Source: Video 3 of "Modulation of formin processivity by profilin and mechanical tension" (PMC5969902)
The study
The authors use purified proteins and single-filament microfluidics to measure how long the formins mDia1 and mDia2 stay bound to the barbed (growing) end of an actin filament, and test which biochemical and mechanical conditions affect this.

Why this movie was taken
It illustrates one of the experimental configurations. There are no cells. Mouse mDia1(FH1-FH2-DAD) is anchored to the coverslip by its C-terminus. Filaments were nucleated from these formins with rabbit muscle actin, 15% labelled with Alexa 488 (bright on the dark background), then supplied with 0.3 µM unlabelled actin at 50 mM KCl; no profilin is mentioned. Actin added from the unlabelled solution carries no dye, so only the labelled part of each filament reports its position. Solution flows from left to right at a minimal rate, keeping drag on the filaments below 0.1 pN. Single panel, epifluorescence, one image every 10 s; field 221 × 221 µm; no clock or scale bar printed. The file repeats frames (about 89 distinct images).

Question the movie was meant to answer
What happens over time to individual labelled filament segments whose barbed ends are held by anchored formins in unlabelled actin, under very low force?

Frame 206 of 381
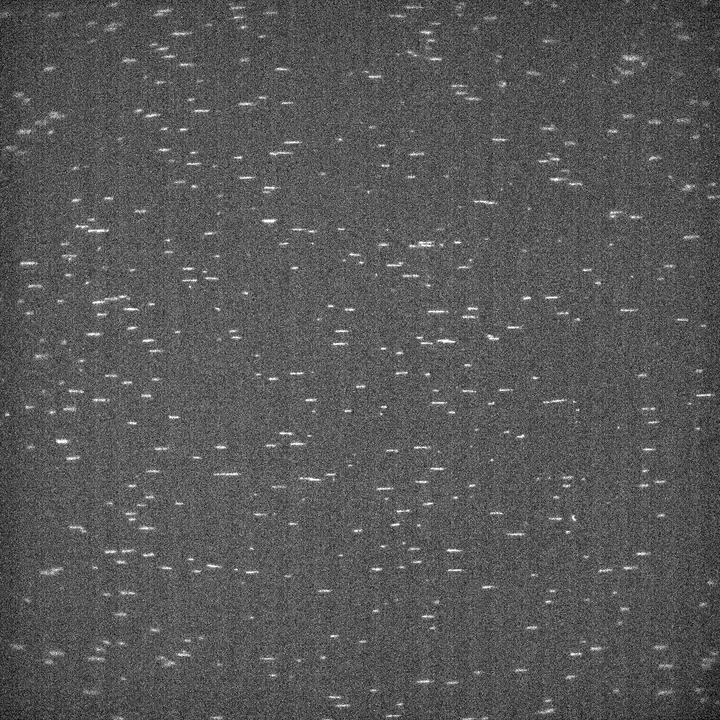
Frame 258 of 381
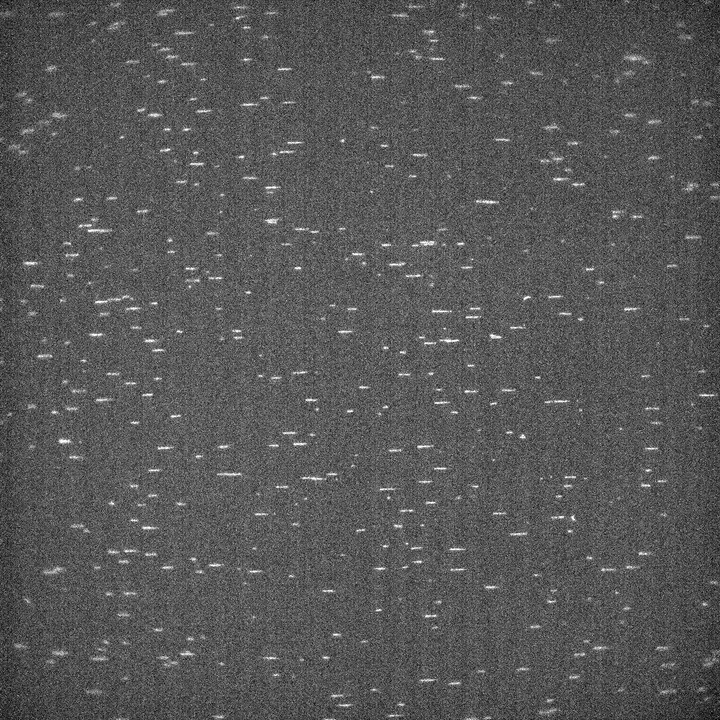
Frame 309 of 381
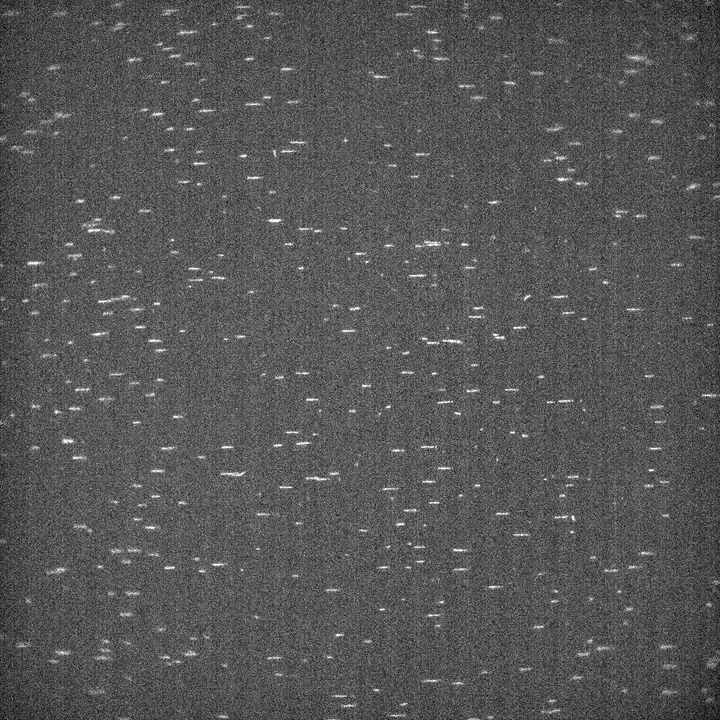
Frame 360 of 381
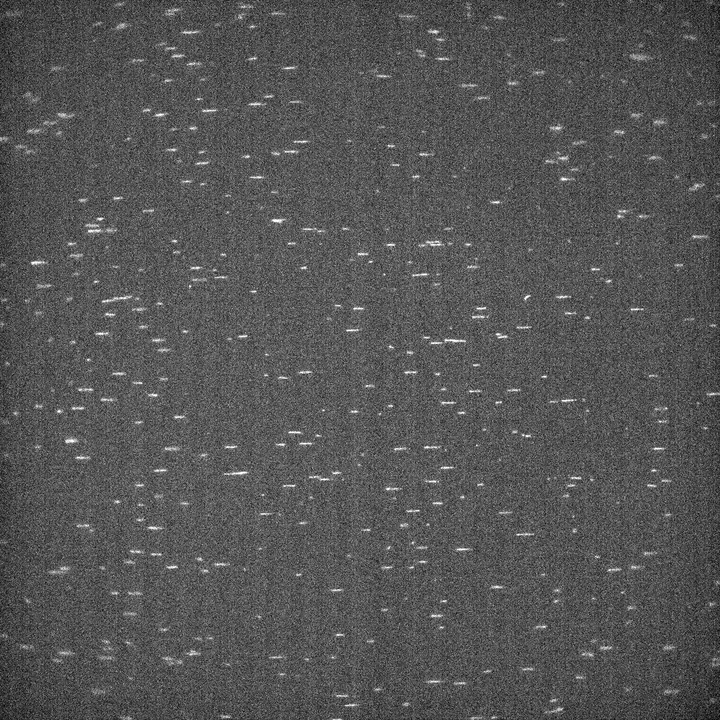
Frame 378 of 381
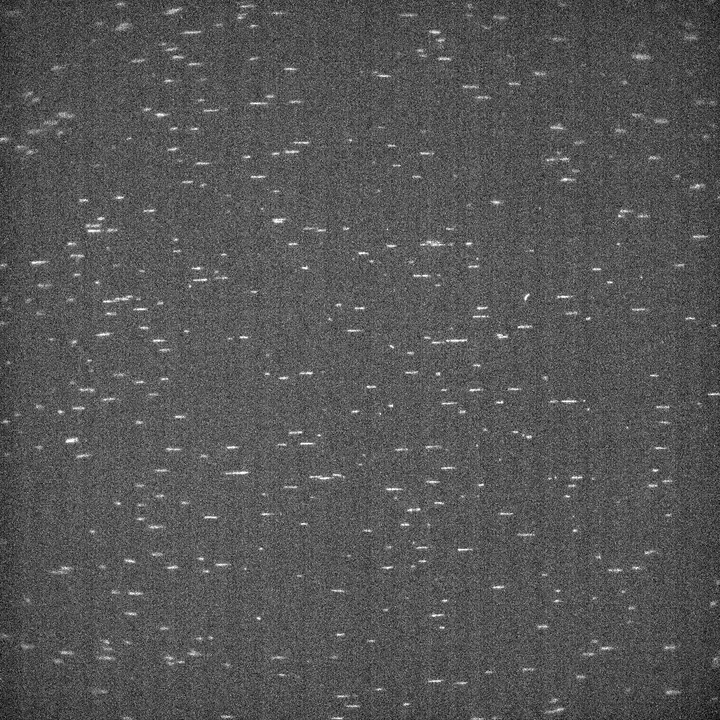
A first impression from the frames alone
Filament loss becomes more frequent after about 10 minutes as dark stretches lengthen. The notes count about 4-9 losses per two-minute interval in the first ten minutes and about 12-16 afterwards, although fewer filaments remained. A constant detachment rate should give a slowly falling count. Filament length, and so drag, rises with time, and the nominal force is very small, so if release by the formin is responsible it would be sensitive to tension far below 1 pN. A longer dark stretch that breaks or entangles more, photodamage, or failing anchors could also raise the rate.

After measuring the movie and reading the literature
Anchored actin filaments detach more often later
In one very slow-flow movie, growing actin filaments held by surface formins disappeared about twice as often per filament after ten minutes (29 of 418) as before (31 of 449); rising drag on longer filaments is the likeliest reason because the paper reports it at stronger flows, but this movie does not prove it.

Each bright dash is the labelled tip of a filament whose growing end is held by a surface formin. As unlabelled actin is added the dash slides downstream at about 7 nm/s throughout, and loss shows as sudden disappearance.

The first reader's counts hold. Of 449 filaments, 60 were lost: 9, 5, 5, 5, 7, 14 and 14 in successive two-minute windows, plus 1 in the last 40 s. That is 31 of 449 up to ten minutes and 29 of the 418 left after it. The hazard rises from 1.19 to 2.57 x1e-4 per second (p=0.004). An unedited automatic list agrees (1.18 to 2.61, p=0.002), as do isolated filaments, less strongly (33 losses of 261, p=0.036). A searched change-point gives p=0.004. The rise is not a smooth trend: Weibull p=0.17, partly because of a small early burst, and the linear trend in isolated filaments is z=0.67 over all times.

The cause is not settled. Length and elapsed time grow together, so the decisive test is whether longer labels are lost sooner at the same moment. In all filaments there is a hint (z=1.86; z=2.40 after 440 s), but overlapping pairs inflate length there. In isolated filaments it disappears (z=0.13, p=0.90; after 440 s z=0.89), and the late raw counts, 16 long against 8 short, are not significant (p=0.15). With 33 losses the clean test has little power, so length is neither shown nor excluded.

Drag on longer filaments remains the likeliest explanation only because the paper reports it for this formin at stronger flows. Against it, the paper's other anchored, low-force survival curves, with 1 uM actin, show no acceleration. Steady growth and increasing sideways jitter argue against a late rise in flow, and brighter areas lost fewer filaments late, which argues weakly against photodamage. Breakage of the dark stretch and anchor loss look identical to release here; the paper's own test leaves up to a quarter of losses to anchors.

What is left as new is small: a late rise in detachment in one movie that the paper treats as nearly force-free, so a single-exponential fit to it would average over a changing rate. The reader's suggestion that formin release senses far less than 1 pN is not established. Varying the flow and light dose, and following only isolated filaments for longer, would decide it.

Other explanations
1. Breakage of the dark stretch in proportion to its length (about 15%). For: also grows with time. Against: dark actin carries no dye; the stepwise partial losses inspected were mostly one of two overlapping filaments leaving (track 63 is a shape change, track 14 unresolved). Not excluded, because a break there looks like release.
2. Failing anchors (about 13%). Up to a quarter of losses: in the paper's test 74% of 37 formins renucleated, after 1-4 pN pulls. Not tested in this movie.
3. A change with elapsed time: flow, actin supply, temperature (about 12%). For: in isolated filaments after 70 s, time fits slightly better than length (log-likelihood -195.73 vs -196.64). Against: elongation stays at 6.5-7.5 nm/s; sideways jitter grows, 0.08 to 0.13 um excess, where a stronger flow should reduce it; late losses are spread over frames (variance/mean 0.69).
4. Photodamage (about 5%). Against: brighter areas lost fewer filaments late (z=-2.04), and the rise was larger at the dim edge (1.04 to 3.67) than in the centre. Weak: illumination varies about 20%, and accumulated dose cannot be separated from time.
5. Chance (about 10%). p is 0.002-0.04 depending on the subset, in one movie; the smooth-trend tests are weaker.

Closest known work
Nearest, opened: PMC5969902 (the source). Same: mDia1, surface anchoring, detachment rising as filaments lengthen in flow. Differs: shown at stronger flows; the nominally <0.1 pN configuration is treated as force-free. Left as new: only the late rise in this one movie, 60 losses of 449, cause untested.
PMC5698482 (opened at selected passages): mDia1 under 0.5-10 pN elongates faster; those passages give no dissociation rate against force.
PMC5614989 (opened at selected passages): about 0.1 pN inhibits Cdc12 elongation without dissociating it, and mDia2 is not inhibited by pulling; a different readout, no length-dependent release.
PMC11773026 (opening only, not opened): Bni1p processivity, not tension.
Six searches found no paper on length-dependent release below 0.1 pN; one on photodamage found no direct match.

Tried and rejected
Raw track endings (109 candidates) mix fading, crossings and edge exits. The first speed estimate was dominated by the tracker's prior and was replaced by centroid fits. My first reading, that loss follows each filament's length, was withdrawn: it came from the full set and did not hold in isolated filaments. A drag estimate from the hazard slope (0.15 per um) was dropped with it, since that slope is only 0.04 (z=0.57) in isolated filaments over all times (0.16, z=2.01, after 70 s, when it cannot be told from time). Sideways jitter as a force gauge: uncalibrated, used only against a late rise in flow. An automatic loss detector on Videos 1 and 2 gave 28 and 36 regions that cannot be told from bleaching, stripes and sideways motion, so no conclusion.

